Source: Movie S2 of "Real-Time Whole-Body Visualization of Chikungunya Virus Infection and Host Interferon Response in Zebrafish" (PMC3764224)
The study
The authors inject chikungunya virus (CHIKV) into the bloodstream of zebrafish larvae about 3 days after fertilization, then follow infected cells and host responses in the living animal.

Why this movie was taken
It is part of the time-lapse series used to follow individual infected cells. The virus, CHIKV-GFP, carries GFP under its subgenomic promoter, so green reports infected cells expressing viral genes. Grey is transmitted light, overlaid with wide-field GFP. Larvae are anaesthetised, embedded in agarose and filmed with a 10x objective, typically at 26°C with stacks at least every 30 min. Three sequences run one after another: head (labels: left eye, right eye, jaw, gills), liver region, tail tip with fin. Anterior left, dorsal up. The yellow clock gives time post-infection (pi): 26 h 00 in the first frame, 52 h 55 in the last; it is not one continuous recording. Scale bar in the head view 100 µm. Red arrows and a black arrowhead are added by the authors.

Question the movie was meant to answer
What happens over time to individual GFP-positive cells in different regions of the larva?

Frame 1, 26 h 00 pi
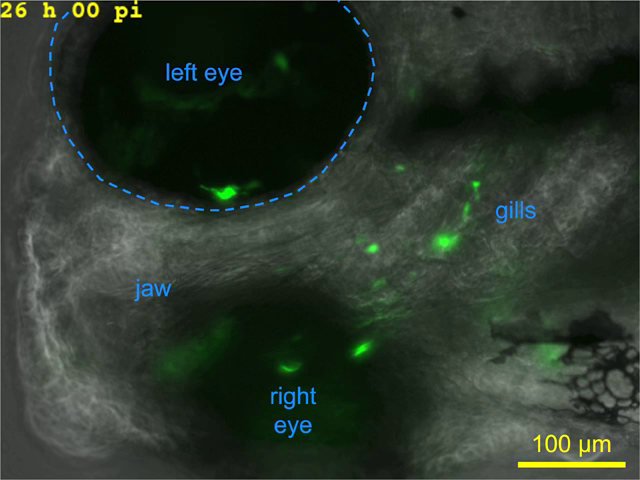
The head of a living zebrafish larva is hosting chikungunya virus about a day after the virus entered its bloodstream. Circulation can carry virions to the vessels, connective tissue, muscle and developing gills of the head. Inside a permissive cell, the RNA genome is copied through a minus strand, and the subgenomic promoter then drives abundant structural-gene RNA. GFP from that promoter therefore marks cells in which replication is well advanced, but not free virus or cells infected too recently to glow. At this age the larva relies on innate defences; in other work, type I interferon is central to restraining this virus. The movie asks whether each infected cell persists, dies or is followed by newly infected neighbours.

At 26 h, infection is established but patchy: isolated cells express GFP strongly while most surrounding tissue shows none. A cell at the ventral edge of the left eye keeps thin processes, suggesting it is still intact. Between the jaw and gills, positive cells are compact or elongated, and fainter parallel strands near the right eye are probably muscle or connective-tissue fibres. Such scatter fits blood-borne seeding, though local spread could contribute. Shape alone cannot settle cell identity, and dim, diffuse patches may be infected cells outside the focal plane.

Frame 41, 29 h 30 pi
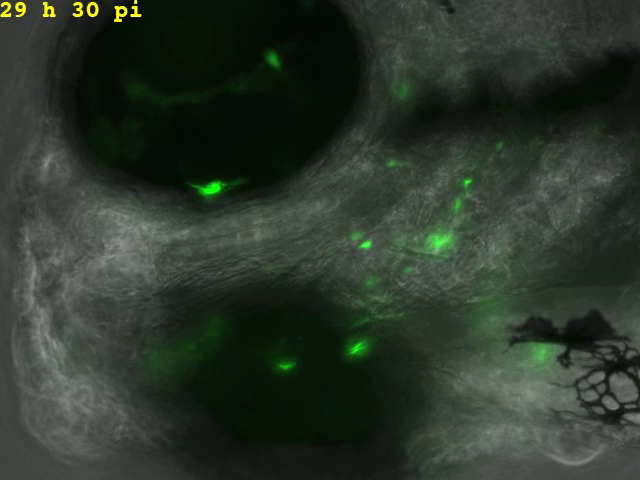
Infection is now turning over cell by cell: one infected cell breaks up while others build up viral gene expression. The faint cell over the right eye, which the authors arrowed, is a small elongated body at 27 h 30, draws up into a compact spot by 28 h 15, is a scatter of dim pieces from 28 h 30, and is essentially gone by 29 h 30. Its crescent-shaped neighbour stays visible, which argues against a simple focus change. GFP is usually a long-lived protein, so contraction, fragments and quick loss together probably mean that the cell died and came apart, rather than merely stopping viral transcription. Whether the virus itself or host defence killed it cannot be told here.

Meanwhile, GFP rises by half or more in a cell in the upper left eye and another just behind that eye, both already faintly visible at 26 h, and a small spot becomes visible at the dorsal end of the gill row. These are probably cells infected earlier whose reporter is only now accumulating. The strongly positive cell at the ventral left eye keeps its processes, so high expression has not yet destroyed it.

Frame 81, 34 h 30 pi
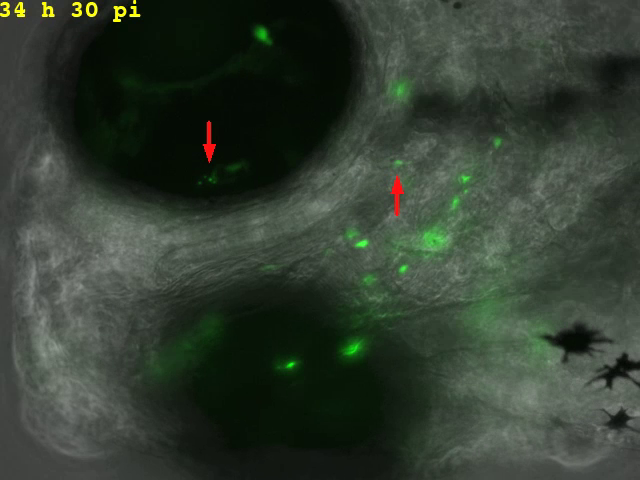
The strongly infected cell at the ventral left eye dies in this interval, so its high viral expression ended in destruction after many hours of apparent integrity. It still has both thin processes at 29 h 45, has drawn in the anterior one by 30 h 15, has rounded up by 31 h 00, and is a cluster of GFP-positive beads by 31 h 45. Beads that hold their GFP suggest membrane-bound fragments, which fits apoptosis better than simple lysis. They then dim over about two hours, perhaps through leakage, degradation or uptake by phagocytes, none of which is visible. A faint elongated body beside them outlasts the collapse, so part of what I called a process may be a separate infected cell.

A spindle-shaped cell between the eye and gills follows, pulling in from an extended form at 33 h 45 to a small spot at 34 h 30. Meanwhile GFP rises in cells behind the left eye, near the jaw and at the dorsal gills. Death is thus unsynchronised, as expected if each cell runs its own infection clock.

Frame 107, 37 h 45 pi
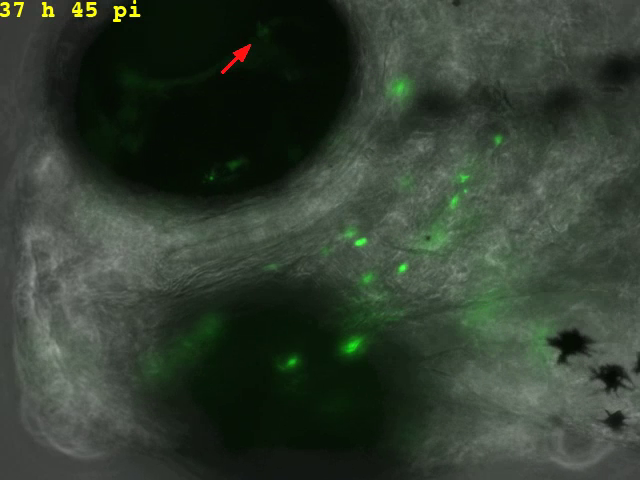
The infected cell in the upper left eye dies after about ten hours in which its GFP rose steadily from the first frame. It keeps a tapered body until 35 h 00, sheds a small piece from its tapering end at 35 h 15, and contracts into a compact spot whose brightness peaks between 35 h 30 and 36 h 15. It then loses most of its GFP by 36 h 30, leaving a faint, ragged remnant. The peak brightens while the total does not, so the cell is condensing rather than making more reporter; the sudden loss suggests that its membrane then failed and soluble GFP escaped. Rapid engulfment is possible, but no phagocyte is visible. By contrast, a few beads of the ventral eye cell still hold GFP about six hours after its collapse, so debris clearance varies.

The remnant of the spindle-shaped cell lasts to 36 h 15 and is gone by 36 h 30. A broad infected patch near the gills, already fading, loses about a third of its signal between 35 h 15 and 35 h 45 while nearby gill cells hold theirs; this is perhaps another death, although movement out of focus could contribute. Most other positive cells persist, and the one behind the left eye keeps brightening, so this still looks like individual deaths, with no clear wave of spread into neighbours.

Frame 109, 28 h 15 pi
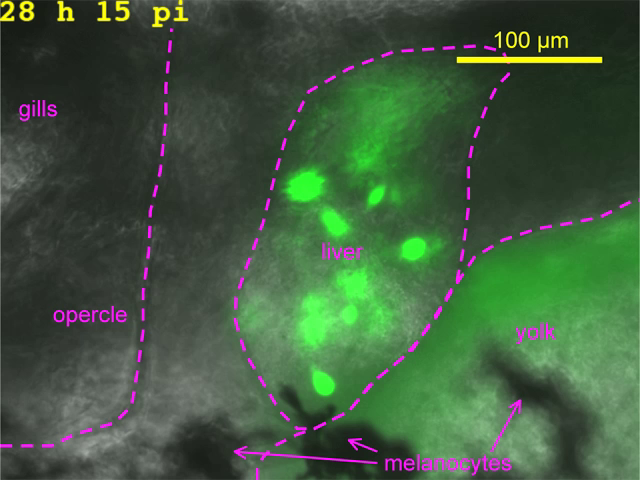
The liver now comes into view, already heavily infected at 28 h 15. The head series ended without further change, and the clock has restarted, so this is a separate starting point rather than a later stage.

About eight strongly GFP-positive cells or clumps lie scattered through the liver, while much of the parenchyma between them shows little signal. Most of the sharp ones are plump, rounded or polygonal bodies roughly 15–25 µm across, although glare may enlarge them. They are probably hepatocytes; the small spindle-shaped cell could instead be endothelial or stromal. Sinusoids bring blood close to hepatocytes, which would favour seeding by circulating virus. The patchiness suggests that only some cells were infected or have progressed to strong subgenomic expression.

The hazy dorsal patch may be deeper infected cells. The yolk's diffuse glow, strongest along its edge, may be autofluorescence, infection of the yolk cell, or both: in larvae given the related Sindbis virus, yolk signal was read as infection (PMC5536907). One frame cannot show whether the rounded cells are healthy or already dying.

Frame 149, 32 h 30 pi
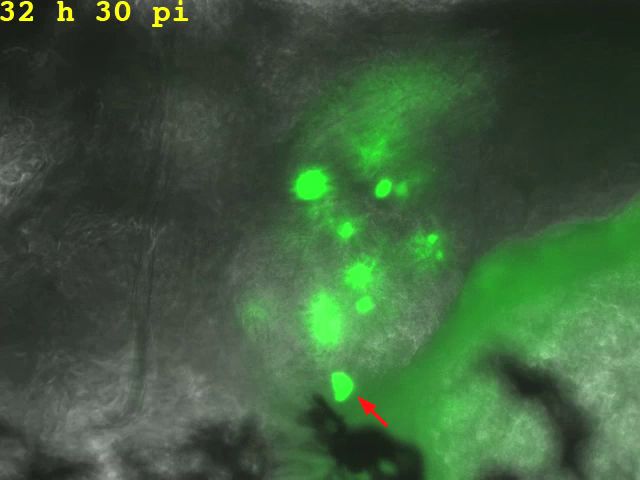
Infected liver cells are now dying one after another, by a fragmentation much like that of the ventral eye cell. The elongated cell has a waist by 29 h 30 and has broken into unequal pieces by 30 h 30, leaving one small spot and haze at 32 h 30. Its dumbbell stage resembles division, but the pieces shrink and fade, so this is breakup. The plump cell nearest the yolk stays smooth until 30 h 30, roughens at 30 h 45, is lobed at 31 h 00 and is a loose cluster of beads by 32 h 00, most of them dimming by 32 h 30.

Surface blebbing followed by GFP-holding fragments fits apoptosis, probably triggered by viral replication, though host signals could contribute. The ventral cell has turned from teardrop to rounded to angular but retains intense GFP, so it is changing shape, not yet visibly broken.

Other strongly positive cells persist beside the dying ones, and no clear new infected neighbour appears, so death remains asynchronous here too.

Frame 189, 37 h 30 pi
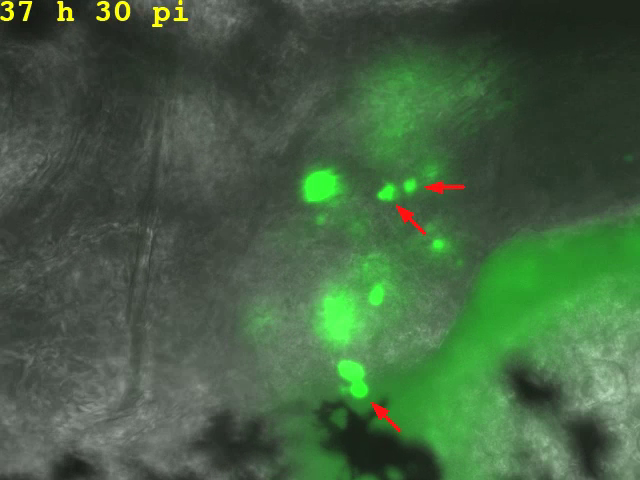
Infected liver cells keep dying singly, at very different speeds. The ventral cell has now entered the breakup I could not confirm earlier: it becomes lobed from 33 h 15, and by 37 h 30 is two intensely GFP-positive lobes joined at a narrow neck, with a faint bleb beside them. Because it keeps its GFP over more than four hours, its membrane is probably still largely sealed; slow apoptotic blebbing fits better than division, given the unequal lobes and extra bleb.

Debris fares just as unevenly. The last compact piece of the elongated cell is lost within about 15 minutes, between 34 h 15 and 34 h 30, suggesting rupture or rapid clearance, whereas one rounded piece of the plump cell near the yolk shrinks slowly but stays intensely positive throughout. That piece may be a well-sealed fragment, or one taken up by a neighbour or phagocyte. A ragged cell in the central liver dims over several hours. The small dorsal cell rounds up by 35 h 00 and becomes lobed at 37 h 30; its dimmer neighbour has become a compact spot, perhaps condensing too.

Two large positive cells or clumps and a compact central cell persist, and no clear newly infected cell replaces those lost, so strongly expressing cells are declining here. Unseen early infections could still exist.

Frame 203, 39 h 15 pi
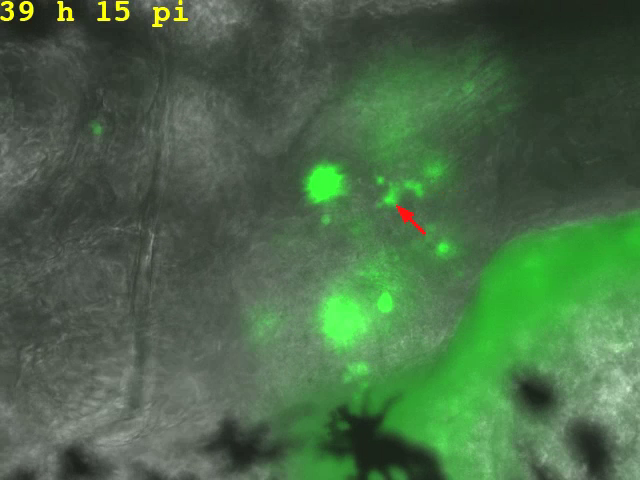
The ventral liver cell completes its death, and its final collapse is far faster than the hours of shape change before it. Both lobes still hold intense GFP at 37 h 45; the lower one has lost almost all of it by 38 h 00 and the upper by 38 h 15, leaving dim, ragged beads that persist to 39 h 15. Because one lobe emptied while the other stayed full and did not swell, they had probably already sealed off from each other, and each then lost membrane integrity, releasing soluble GFP. That fits apoptotic breakup ending in secondary necrosis. Rapid engulfment is possible, but no phagocyte is visible, and daughters of a division would not be expected to vanish this way.

The two small dorsal cells fragment more gradually, becoming a scatter of small, irregular GFP-positive pieces by 39 h 00 to 39 h 15. The two large positive bodies persist, so a neighbour's rupture does not immediately trigger their death.

In front of the liver, over the gill region, a compact GFP-positive body is suddenly present at 39 h 15 though nothing was there 15 minutes earlier. That is probably too abrupt for reporter build-up, so it is more likely a moving cell or debris that entered the view or focus than a newly infected cell.

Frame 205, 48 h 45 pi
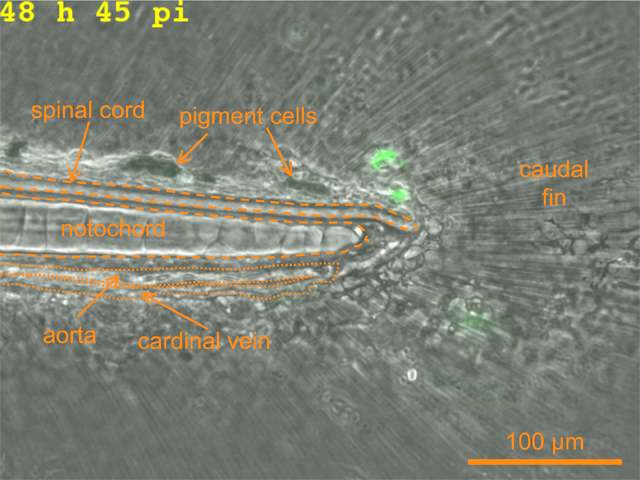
At 48 h 45 the infection in the tail tip is sparse, in a thin tissue where single infected cells can be set against recognisable anatomy. This starts a separate sequence, so the drop from many positive liver cells to a few here reflects the region and time sampled, not clearance.

Two small cells or clumps, about 25 µm apart, express GFP strongly at the base of the caudal fin, just dorsal to the spinal cord's end. A dim patch lies in the ventral fin, perhaps a weakly expressing or out-of-focus cell. The outlined spinal cord, notochord, aorta and vein show no clear GFP. The bright cells lie roughly 65 and 80 µm from the outlined vessel loop, on the far side of the notochord and spinal cord, so virus probably left the blood to reach them, or spread from cells infected earlier. They are probably fin fibroblasts, which lie among the radiating collagen-rich actinotrichia, though epidermis is possible. The upper one is ragged, which could mean processes or early fragmentation; one frame cannot tell.

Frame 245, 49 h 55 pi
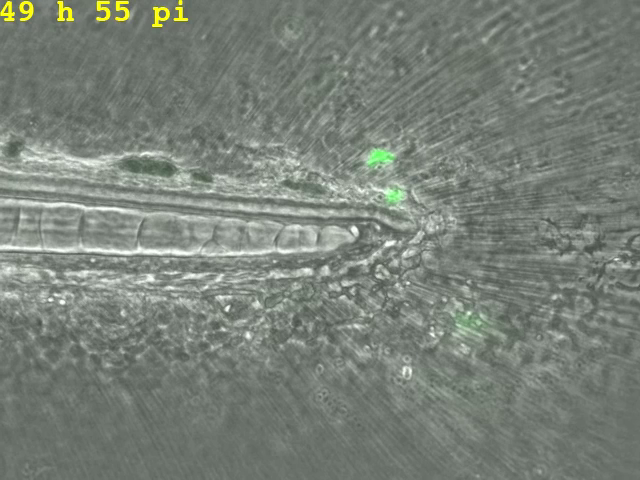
The two infected cells at the base of the caudal fin survive this interval of a little over an hour, and the more dorsal one changes shape while keeping its GFP. At 48 h 45 it is a ragged arch with small outlying pieces; by 49 h 05 it is more compact, and by 49 h 55 it is a filled, angular body of similar brightness. Pieces drawing back into one body argue against the early fragmentation I raised, and suggest instead a cell pulling in its processes. That could be ordinary fibroblast remodelling, or the contraction that preceded breakup in the head and liver; a slight tilt of the cell could also contribute.

Its neighbour becomes slightly more irregular but stays bright, and the dim patch in the ventral fin persists. No new GFP-positive cell appears nearby, but this interval is too short to rule out spread, because a newly infected cell needs hours to build up visible reporter.

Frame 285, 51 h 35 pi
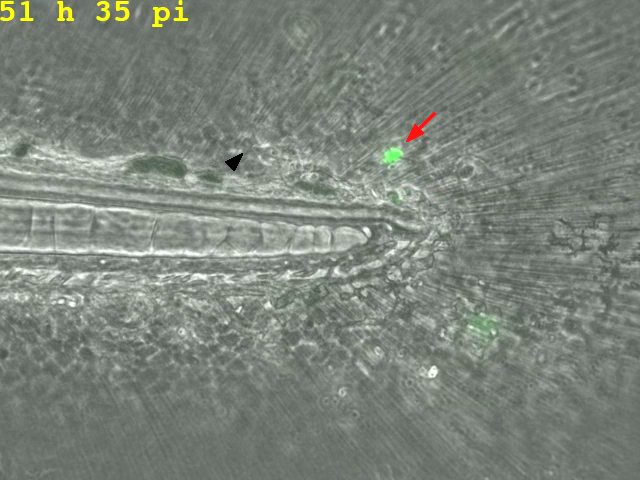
The infected fin-base cell nearest the spinal cord's end dies, following the sequence seen in the head and liver. It is still bright but patchy at 50 h 25 and more compact at 50 h 45. By 51 h 15 it has lost most of its GFP, leaving dim fragments and, at 51 h 35, a faint spot among small rounded outlines. The outlines persist in transmitted light as GFP disappears, which suggests apoptotic blebs losing membrane integrity and leaking reporter, rather than the whole cell leaving the focal plane.

The more dorsal cell keeps intense GFP but contracts to a small, rounder body by 51 h 35. Further shrinkage now favours contraction before death over ordinary remodelling.

The authors' arrowhead appears at 51 h 15 and has moved about 140 µm tailward by 51 h 35. It probably tracks a leukocyte drawn by dying-cell or inflammatory signals; at roughly 7 µm/min this is plausible, but its identity is unclear here. It has not reached the dead cell, so cannot explain that GFP loss.

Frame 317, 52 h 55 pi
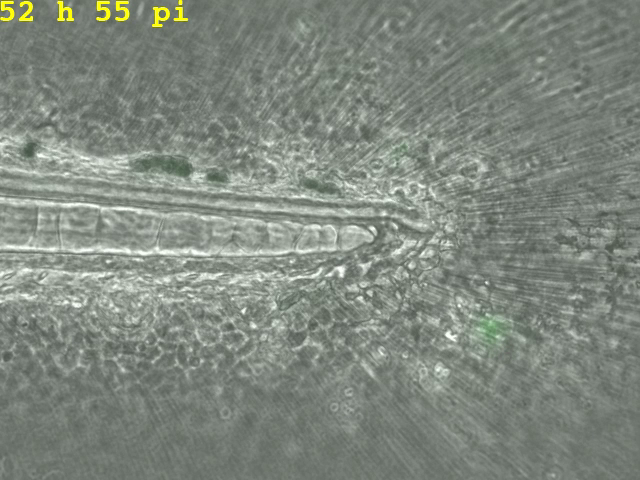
The second infected fin-base cell dies too, about an hour after its neighbour, and its final collapse coincides with a visit by the presumed leukocyte. It holds intense GFP as a compact, still shrinking body until 52 h 15, then loses over nine-tenths of it by 52 h 20, leaving dim, ragged traces that are barely detectable at 52 h 55. So the earlier contraction did precede death. A drop within five minutes suggests abrupt membrane failure and escape of soluble reporter, whereas the neighbour's GFP took tens of minutes to fade.

The presumed leukocyte marked by the arrowhead stays dorsal to the first cell's remains, lies close against this cell from about 52 h 05 to 52 h 15, and has moved on tailward by 52 h 20, just as the GFP disappears. The cell had been contracting well beforehand, so the visitor did not start its death, but the timing makes it plausible that contact tipped a failing membrane; one event cannot exclude coincidence. It carries no visible GFP away, and traces stay behind, so wholesale engulfment is unlikely.

The dim ventral-fin patch persists and brightens slightly, and no new positive cell appears. Across all three regions, strongly expressing cells die individually, usually by shrinking or fragmenting, while some outlast the recording.

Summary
Chikungunya virus replicates in scattered cells of the larva, and GFP from the subgenomic promoter marks cells in which viral expression is well advanced. The cells hold reporter for hours, some visibly gaining it, then most followed cells shrink or fragment and lose it.

In the head (26 h 00 to about 37 h 45), a cell over the right eye rounds up and fragments by 28 h 30, the ventral left-eye cell beads by 31 h 45, and the upper left-eye cell, whose GFP had risen for about ten hours, collapses by 36 h 30. In the liver (28 h 15 to 39 h 15), probable hepatocytes break up singly; the ventral one spends hours lobed, then empties between 37 h 45 and 38 h 15. At the fin base (48 h 45 to 52 h 55), two probable fibroblasts contract and die: one fades over tens of minutes around 51 h 15, the other empties between 52 h 15 and 52 h 20.

The pattern suggests apoptotic-like breakup ending in membrane failure, timed independently in each cell. Whether virus or host response triggers it is not shown.

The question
Individual GFP-positive cells in all three regions typically shrink, round up or fragment, then lose their GFP and leave dim debris. The movie answers this clearly for the followed cells: head, 28 h 15 to 29 h 30, 30 h 15 to 31 h 45 and 35 h 15 to 36 h 30; liver, 29 h 30 to 32 h 30 and 37 h 45 to 38 h 15; tail, 50 h 45 to 52 h 20.

The wider answer is partial. Some cells outlast their sequences, including two near the right eye, and two large bodies and a compact central cell in the liver. Gradual new GFP is seen only in the head; a GFP-positive body over the gills in the last liver time point appears too suddenly to count as new expression. Spread from neighbours is not shown. No death marker confirms apoptosis, and the start of infection is unseen, so total lifespan is unknown.

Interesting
1. The ventral liver cell's lobes empty about 15 minutes apart after hours of intense GFP. They may have sealed off before each membrane failed. I am fairly sure of the sequence, less of the mechanism. Annexin V, a membrane-impermeant dye and a caspase reporter, imaged every minute, would test it.

2. A motile cell, probably a leukocyte, lies against the contracting fin cell from about 52 h 05 to 52 h 15, and the fin cell loses over nine-tenths of its GFP within five minutes as the visitor leaves, with no visible uptake. Contact may tip a dying cell into membrane failure, or the timing may be chance. In other work on this model, neutrophil loss made larvae more susceptible and macrophage loss only modestly worsened disease (PMC8138431), so the visitor's identity matters. I am fairly sure of the timing, unsure of its meaning. Neutrophil and macrophage reporter lines, plus ablation of each, would test whether visits alter death timing.

3. Debris differs greatly in how long it keeps GFP. One rounded piece of the plump liver cell stays intensely positive from its breakup around 32 h to 39 h 15, while the elongated cell's last piece is lost within about 15 minutes. The lasting piece could be a well-sealed fragment or lie inside another cell. I am sure of the difference, unsure of the cause. A membrane label on neighbouring hepatocytes and macrophages, with a pH-sensitive reporter, would show which pieces are engulfed.

